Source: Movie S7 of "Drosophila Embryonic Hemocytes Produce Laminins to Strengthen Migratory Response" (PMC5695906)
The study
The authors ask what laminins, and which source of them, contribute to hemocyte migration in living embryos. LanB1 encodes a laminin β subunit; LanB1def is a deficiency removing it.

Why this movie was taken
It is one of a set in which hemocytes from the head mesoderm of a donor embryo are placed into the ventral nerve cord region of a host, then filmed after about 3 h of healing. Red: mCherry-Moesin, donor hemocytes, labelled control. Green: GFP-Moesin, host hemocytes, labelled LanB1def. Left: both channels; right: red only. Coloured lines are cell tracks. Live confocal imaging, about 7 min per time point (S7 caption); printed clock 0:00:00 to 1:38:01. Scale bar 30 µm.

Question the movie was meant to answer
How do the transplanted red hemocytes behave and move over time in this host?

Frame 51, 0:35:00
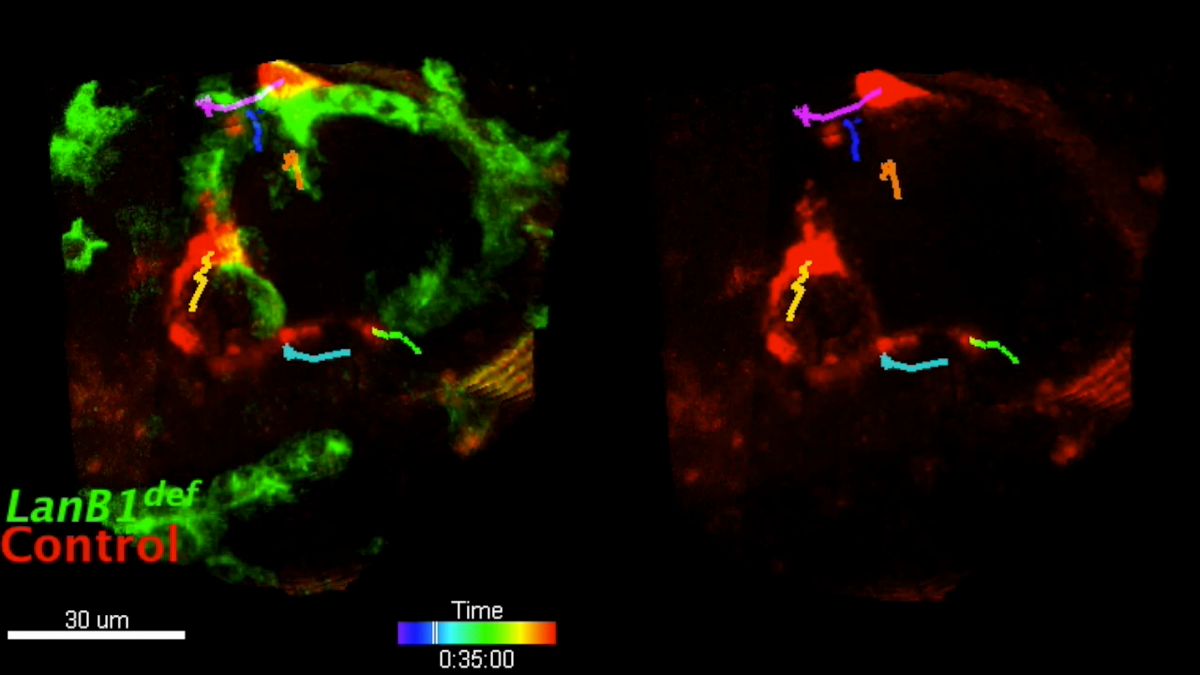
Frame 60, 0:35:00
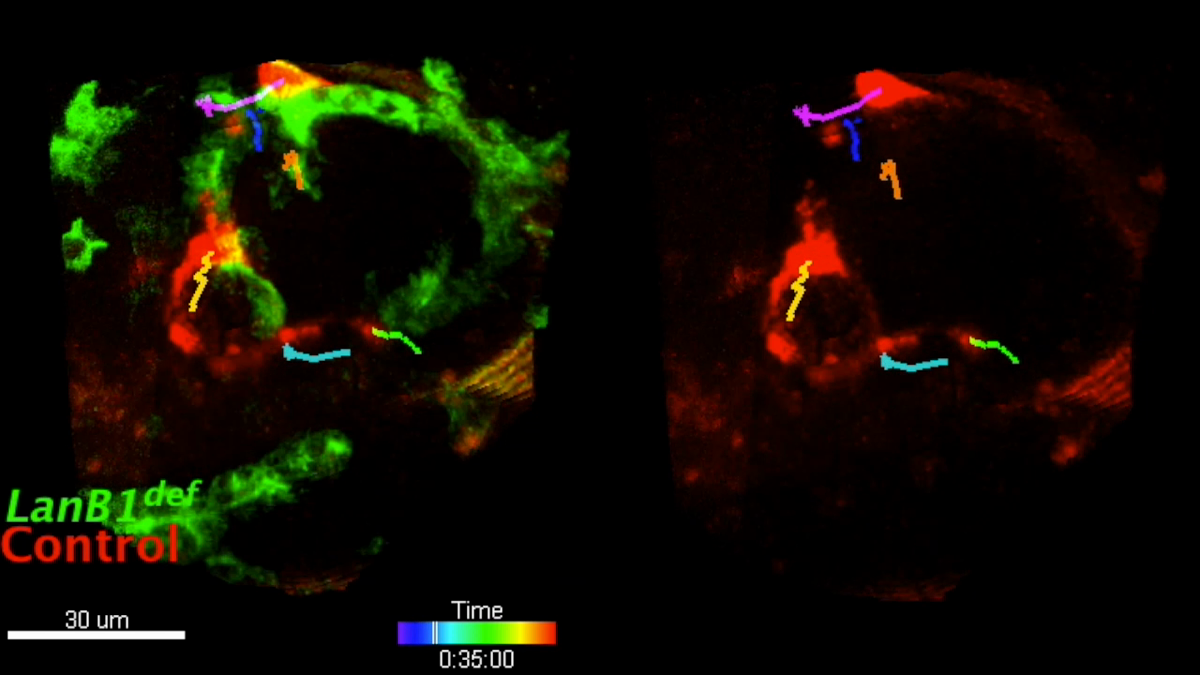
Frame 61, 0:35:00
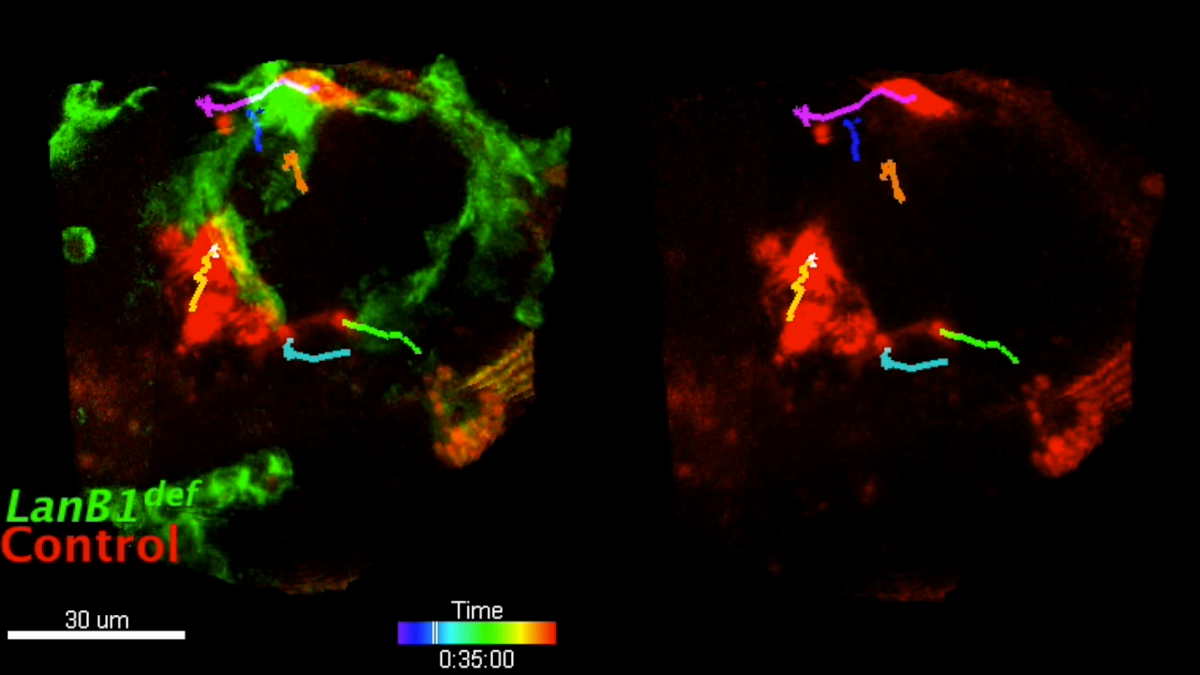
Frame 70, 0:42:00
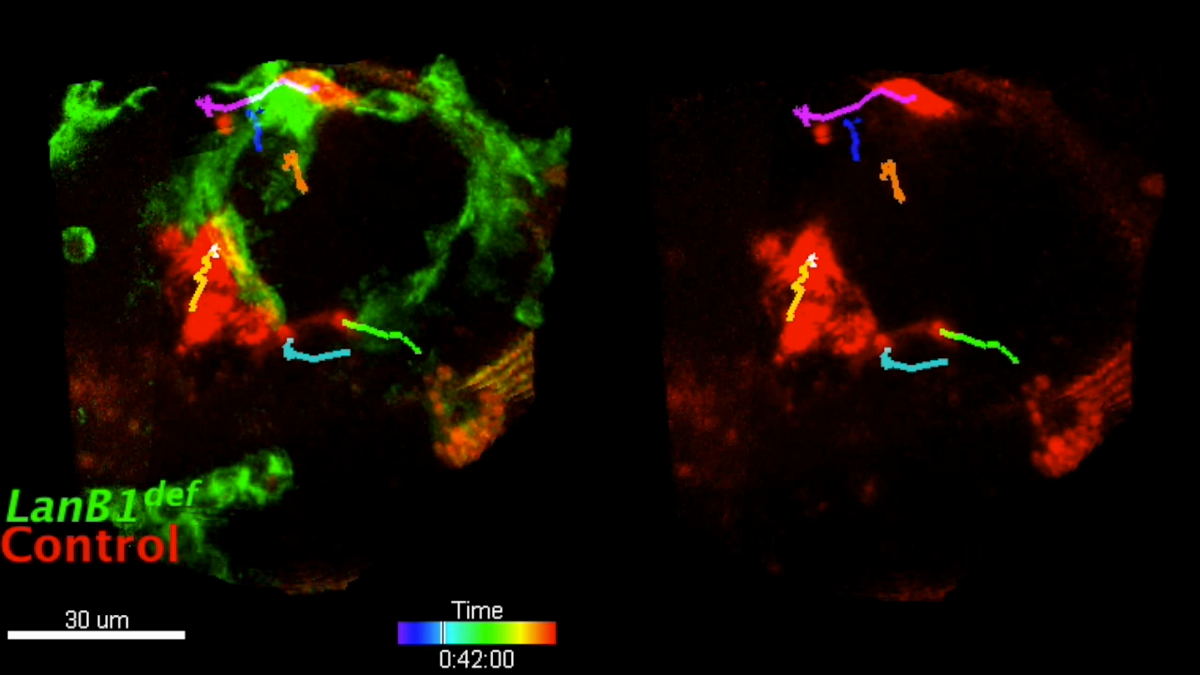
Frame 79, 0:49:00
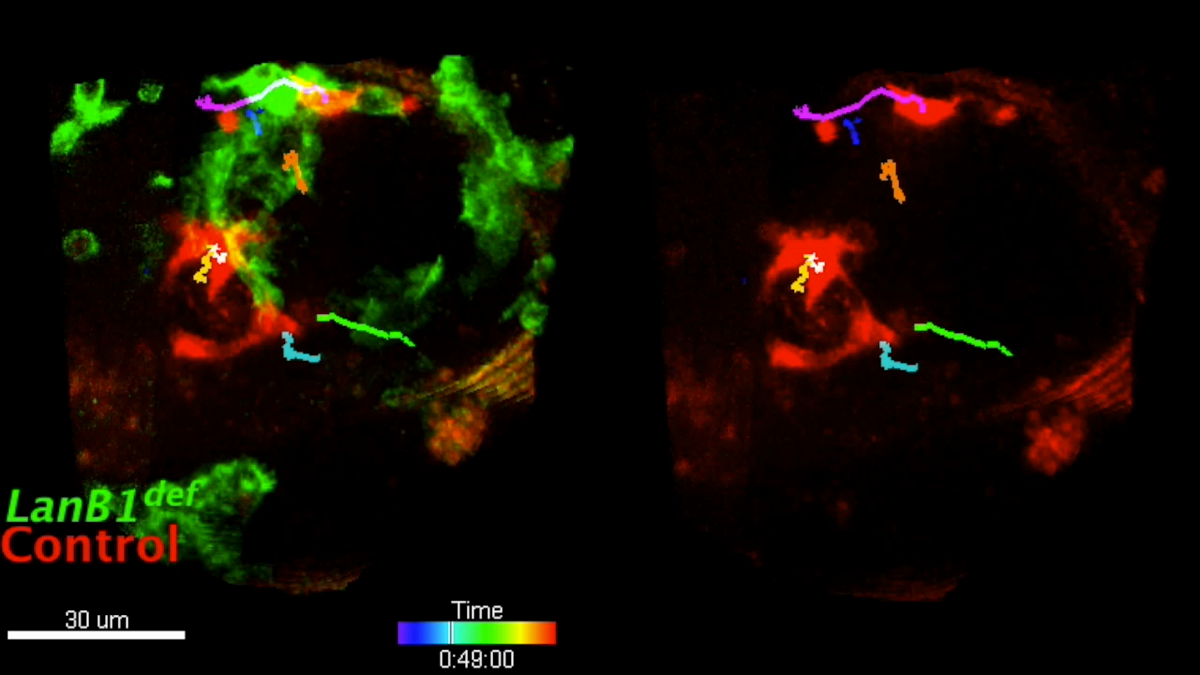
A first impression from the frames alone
Donor ring opens, fills, reopens and re-forms at the same place. Seen: a ring at 0:35, a nearly filled sheet at 0:42, a ring again at 0:49, separated pieces at 0:56, partial rings from 1:03 to 1:31, and a smooth, nearly complete ring about 16 µm across at 1:38 with faint mCherry-Moesin inside. Recurrence in one place after the cells have exchanged positions suggests a lasting feature of the site, not one cell's shape. Candidates are a domed unlabelled tissue that hemocytes wrap, a cavity, an oversized target that several cells try to enclose together, or an actin-rich edge around one very thin lamella. Faint interior signal favours a thin covering layer but does not prove it.

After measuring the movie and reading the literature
Blood cells take turns covering one round body
In one fly embryo, transplanted and host blood cells together outline an unlabelled round space or body about 14 to 19 µm wide, and in one of 15 images red cells cover nearly all of it before it is bare again.

What cannot be known comes first. The contents of the space are unlabelled, there is no depth information, and there is one embryo, one site and one filling event, seen in 1 of 15 real images. Cause and mechanism are untested.

The sequence that the first reader described is there. Beside the green host band is a rounded dark space about 14-19 µm across, outlined by hemocytes in 14 of 15 images. At t=42 min red covers nearly all of it, and by t=49 it is open again: median red in the middle goes 20, 207, 52 in three successive images. It stays somewhat redder afterwards. The outline is at least 90% complete in 10 of 15 images, including the last two, and 72-86% in four. The rest of the field does not jump at t=42, although the muscle area brightens then and stays brighter, so a plane change limited to this site is unlikely but not excluded.

Two details change. The outline is present from the first image. And it is shared: a green host cell forms its right side at t=0-35, and red donor signal dominates there from t=42 to 84. So it is not one cell's shape.

Does it belong to the site? The centre moves about 12 µm up and left, while muscle stays still. Background specks in one box move the same way, and subtracting them reduces scatter from 4.0 to 1.7 µm. But slow trends match easily: step by step, the agreement is about 0.6 in x and only 0.2 in y (hand arithmetic). The box also failed its last check, and other boxes gave other amounts. I call this suggestive.

The simplest reading, at about 0.5, is an unlabelled round host structure that hemocytes of both origins pack around and that donor cells briefly covered. A large dead body and a cavity, about 0.2 each, remain open.

The paper uses this embryo, in Fig. 2C and C', for speed and lamellipodia area; no ring was found in the passages read. None of three other movies inspected shows the sequence, which says nothing about laminin. The nearest opened paper, PMC7262594, shows embryonic macrophages wrapping large dead cells. What is left as new is one shared outline, covered once and bared: a modest case of a known kind.

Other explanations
Large dead body or graft-wound debris being enclosed, about 0.2. For: a graft wound was made 3 h earlier; embryonic macrophages envelop large UV-killed cells in one or two cups (PMC7262594). Against: 14-19 µm exceeds the ~10 µm cups described; no clear shrinkage in 98 min, though the radius is poorly fixed. No death marker.

Cavity or gap bordered by hemocytes and crossed once, about 0.2. For: looks the same with an unlabelled interior. Against, weakly: faint textured red inside after t=42, which out-of-focus light could also give.

Focus, projection or site-only plane change making the fill, about 0.05. Against: a check. For: the muscle box brightened at the same image, and the fill is a single image.

One thin lamella with a bright edge, or a giant vacuole, about 0.05. Against: the rim is made of both host and donor cells, and its occupants change.

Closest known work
Nearest: PMC7262594 (opened at passages): fly embryonic macrophages envelop large UV-killed cells in one or two cups, up to about 10 µm. Same: hemocytes wrap a large round target. Differs: known dead target, smaller. Left as new: only a single embryo in which donor and host cells share an outline that is briefly covered and bared.
PMC4199487 (opened at passages): laminin- or collagen-stripped larval fat body is encapsulated by lamellocytes. Same: blood cells on matrix-poor self-tissue. Differs: larval, lamellocytes, melanised.
PMC5714436 (opened at passages): migrating hemocytes deliver basement membrane in embryos. No ring that opens and closes was seen in the passages.
PMC7612538, PMC10952863: search listings only, not opened.

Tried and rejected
Phase correlation for drift gave conflicting answers between boxes and was replaced by bounded speck matching. Box L1 failed the longer-lag check, box B had weak correlations (0.14-0.51), a top green box was unstable, and the chosen box L2 failed its last lag check. L2 was chosen after seeing these results. Red-only fits caught other structures, so red and green were combined. The t=42 fit was left out of the drift test as there is no ring in that image. Track lines were masked. My earlier claim that the drift comparison showed the outline belongs to the tissue is withdrawn as too strong, because the y steps hardly agree (about 0.2).

